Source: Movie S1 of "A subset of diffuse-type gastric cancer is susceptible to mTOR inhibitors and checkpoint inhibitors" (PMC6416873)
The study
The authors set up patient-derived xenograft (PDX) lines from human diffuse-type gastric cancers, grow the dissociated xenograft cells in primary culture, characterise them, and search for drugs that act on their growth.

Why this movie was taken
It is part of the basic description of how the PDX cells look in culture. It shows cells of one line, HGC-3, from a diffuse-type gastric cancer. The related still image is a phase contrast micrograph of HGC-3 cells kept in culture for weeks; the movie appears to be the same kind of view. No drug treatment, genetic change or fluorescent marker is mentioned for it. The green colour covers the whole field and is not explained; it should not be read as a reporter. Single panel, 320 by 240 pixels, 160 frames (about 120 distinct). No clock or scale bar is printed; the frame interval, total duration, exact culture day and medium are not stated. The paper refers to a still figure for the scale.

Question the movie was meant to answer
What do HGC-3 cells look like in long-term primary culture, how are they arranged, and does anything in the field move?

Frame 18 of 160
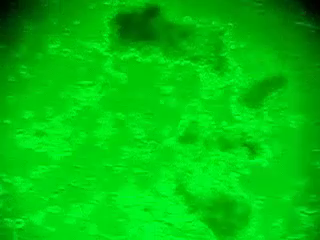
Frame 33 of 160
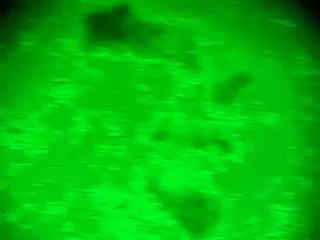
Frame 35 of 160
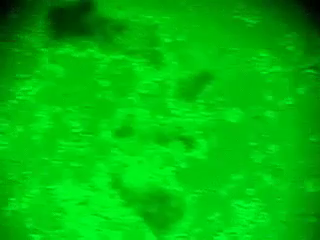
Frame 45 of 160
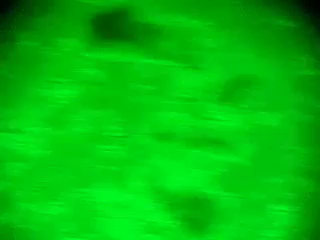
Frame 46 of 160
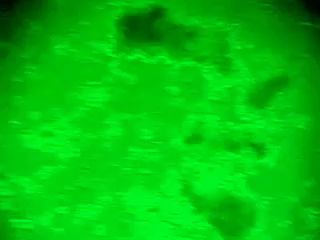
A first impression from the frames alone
HGC-3 cells appear to build, or stay joined in, a large tethered tissue that sways like a frond above a layer of attached single cells. Seen: after most stops the raised parts swing in step against fixed neighbouring cells, then settle in the same place, and nothing tears loose. The free end of the elongated mass moves farthest, by up to about one cell width; the largest mass moves by about half. With the dish still, the body is still. Known: diffuse-type gastric cancers commonly have weakened E-cadherin adhesion and grow as single or poorly ordered cells. Inferred: cells in this body hold to one another, or to shared matrix or mucus, more firmly than to the plastic. A coherent, flexible, multicellular structure is therefore unexpected in this tumour type, and it coexists with loosely grouped attached cells. My notes record a similar brief sway in a companion clip of MKN45 cells captioned as kelp-like, so the structure may not be unique to this line. The identity and viability of its cells are unknown.

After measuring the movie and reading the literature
Swaying cell sheet is the paper's "kelp-like structure"
When the dish is pushed and stopped, a millimetre-wide sheet of stomach-cancer cells rocks over cells stuck to the plastic and settles back; this is the "kelp-like structure" the authors filmed and named, and what holds it together is untested.

What holds this body together could not be tested: the paper gives no section or stain of it. What can be tested is the motion, and it is real. After 8 of 9 stops of the dish, a connected region of one HGC-3 culture swings against fixed neighbouring cells; in 0 of 5 still controls does it. The exception is a stop reached slowly. In frames 19, 22 and 23 the largest mass lies -5.1, -2.6 and +1.5 px from rest and the elongated tip -7.2, -4.4 and +2.1 px, with background scatter of 0.2 px or less. Optical flow agrees, and the swing fades by about frame 30. Late in each stop the large parts lie within about 1.1 px of one place, the tip within 1.6 px; the agreement is not exact.

The moving region is larger than the dark masses. It includes pale cells between them, ends abruptly, and moves in phase, the clumps about half as far as the largest mass and the tip up to 1.7 times as far. In two stops with small swings the region broke into pieces at my threshold. By eye from Fig. 1k it is about 1 mm across.

The likeliest cause is ordinary: a cell sheet loosened from the plastic is rocked by medium still moving. Fluid as driver is inferred. Settling does not measure stiffness, and no attachment point is seen.

The source paper reports the structure. Movie S1 is captioned "Kelp-like structures", Fig. 1k is this field, and the text describes them in five cultures, suggests they are a feature of diffuse-type cells in vitro, took RNA from three, and places their cells in the easily-detached fraction. Of four companion movies, only MKN45 shows a comparably large swaying region (9 of 13 stops); HGC-18 and HGC-20 show small patches, and NUGC-4 cannot be judged because one still control failed. No negative-control line was filmed.

The first reader's interpretation is partly supported. A coherent body above attached cells is seen; cells gripping each other is not, since mucus, matrix or DNA would look alike. HGC-3 has a CDH1 frameshift at 95% with copy loss and almost no E-cadherin in its xenograft, a link the passages read do not make. But kelp-like structures also occur in E-cadherin-positive HGC-18 and -20, and coherence without E-cadherin is known elsewhere: integrin-held gastric aggregates, an E-cadherin-negative sphere-forming breast line. High EPCAM and CD44 name candidates, no more. What is new is a measurement and a modest question.

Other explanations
1. Mucus, DNA or matrix as the main glue, with cells embedded (about 35%; compatible with a sheet). For: mucin-stained signet ring cells in HGC-3 xenograft, near-absent E-cadherin. Against: round cells fill much of the moving region, which does not exclude matrix.
2. Undissociated xenograft fragment that settled (10-15%). For: growth not filmed. Against: the paper says it appears after weeks, and in established lines too; MKN45 shows a comparable sway.
3. Acellular clot (about 5%). Against: visible cells; RNA.
4. Optical shift, drift or rolling blur (under 3%). Against: background scatter about 0.1 px while the body moves 2-5 px, alternating sign, 0 of 5 still controls.
5. Active movement (under 1%). Against: no motion at rest.
6. Elastic recoil instead of fluid setting the rhythm: cannot tell; frame rate unknown and the swing is sampled near its limit. Loose particles also shift in MKN45, which favours moving fluid.

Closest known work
Nearest: PMC6416873 (source, opened): same structure, same field, named and used for RNA. Left as new: only numbers for the sway and the untested link to E-cadherin loss.
PMC10874580 (opened in part): AGS, MKN45 and HGC27 cluster when kept off the substrate; EDTA used to keep them single. Same: spontaneous clustering in gastric cancer lines. Differs: forced suspension, no attached swaying sheet.
PMC6668446 (opened in part): gastric cancer aggregates of about 10-100 cells, adhesion mediated by integrin alphaV-beta3. Differs: small floating aggregates.
PMC3790762 (opened in part): E-cadherin-deleted SKBR3 makes loose clumps dispersed by pipetting; MDA-MB-436 makes spheres without surface E-cadherin. Same question in breast lines; so coherence without E-cadherin is known.
PMC6627523 (opened for a word search, no match).
Nanki et al. and Yan et al. (not opened): known through the source's discussion, diffuse-type cancers as solid or loosely cohesive clusters.

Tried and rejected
Dense-flow resting-position test: background residuals of several px, discarded and replaced by a check. Automatic cell sizing: found halo fragments (2.8 px), not used. NUGC-4 run 110-119: stage moving, rejected. NUGC-4 still control 1-25: failed at 7.3%, so that movie is not used. My first statements that HGC-20 sways strongly and that a large body is unique to HGC-3 were withdrawn: counts give HGC-20 at most 8% and MKN45 up to 30%. HGC-18 background scatter rises to 0.23-0.27 px in its later stops, so its patches are weak evidence. Searches found no second report of kelp-like structures in gastric cancer culture.

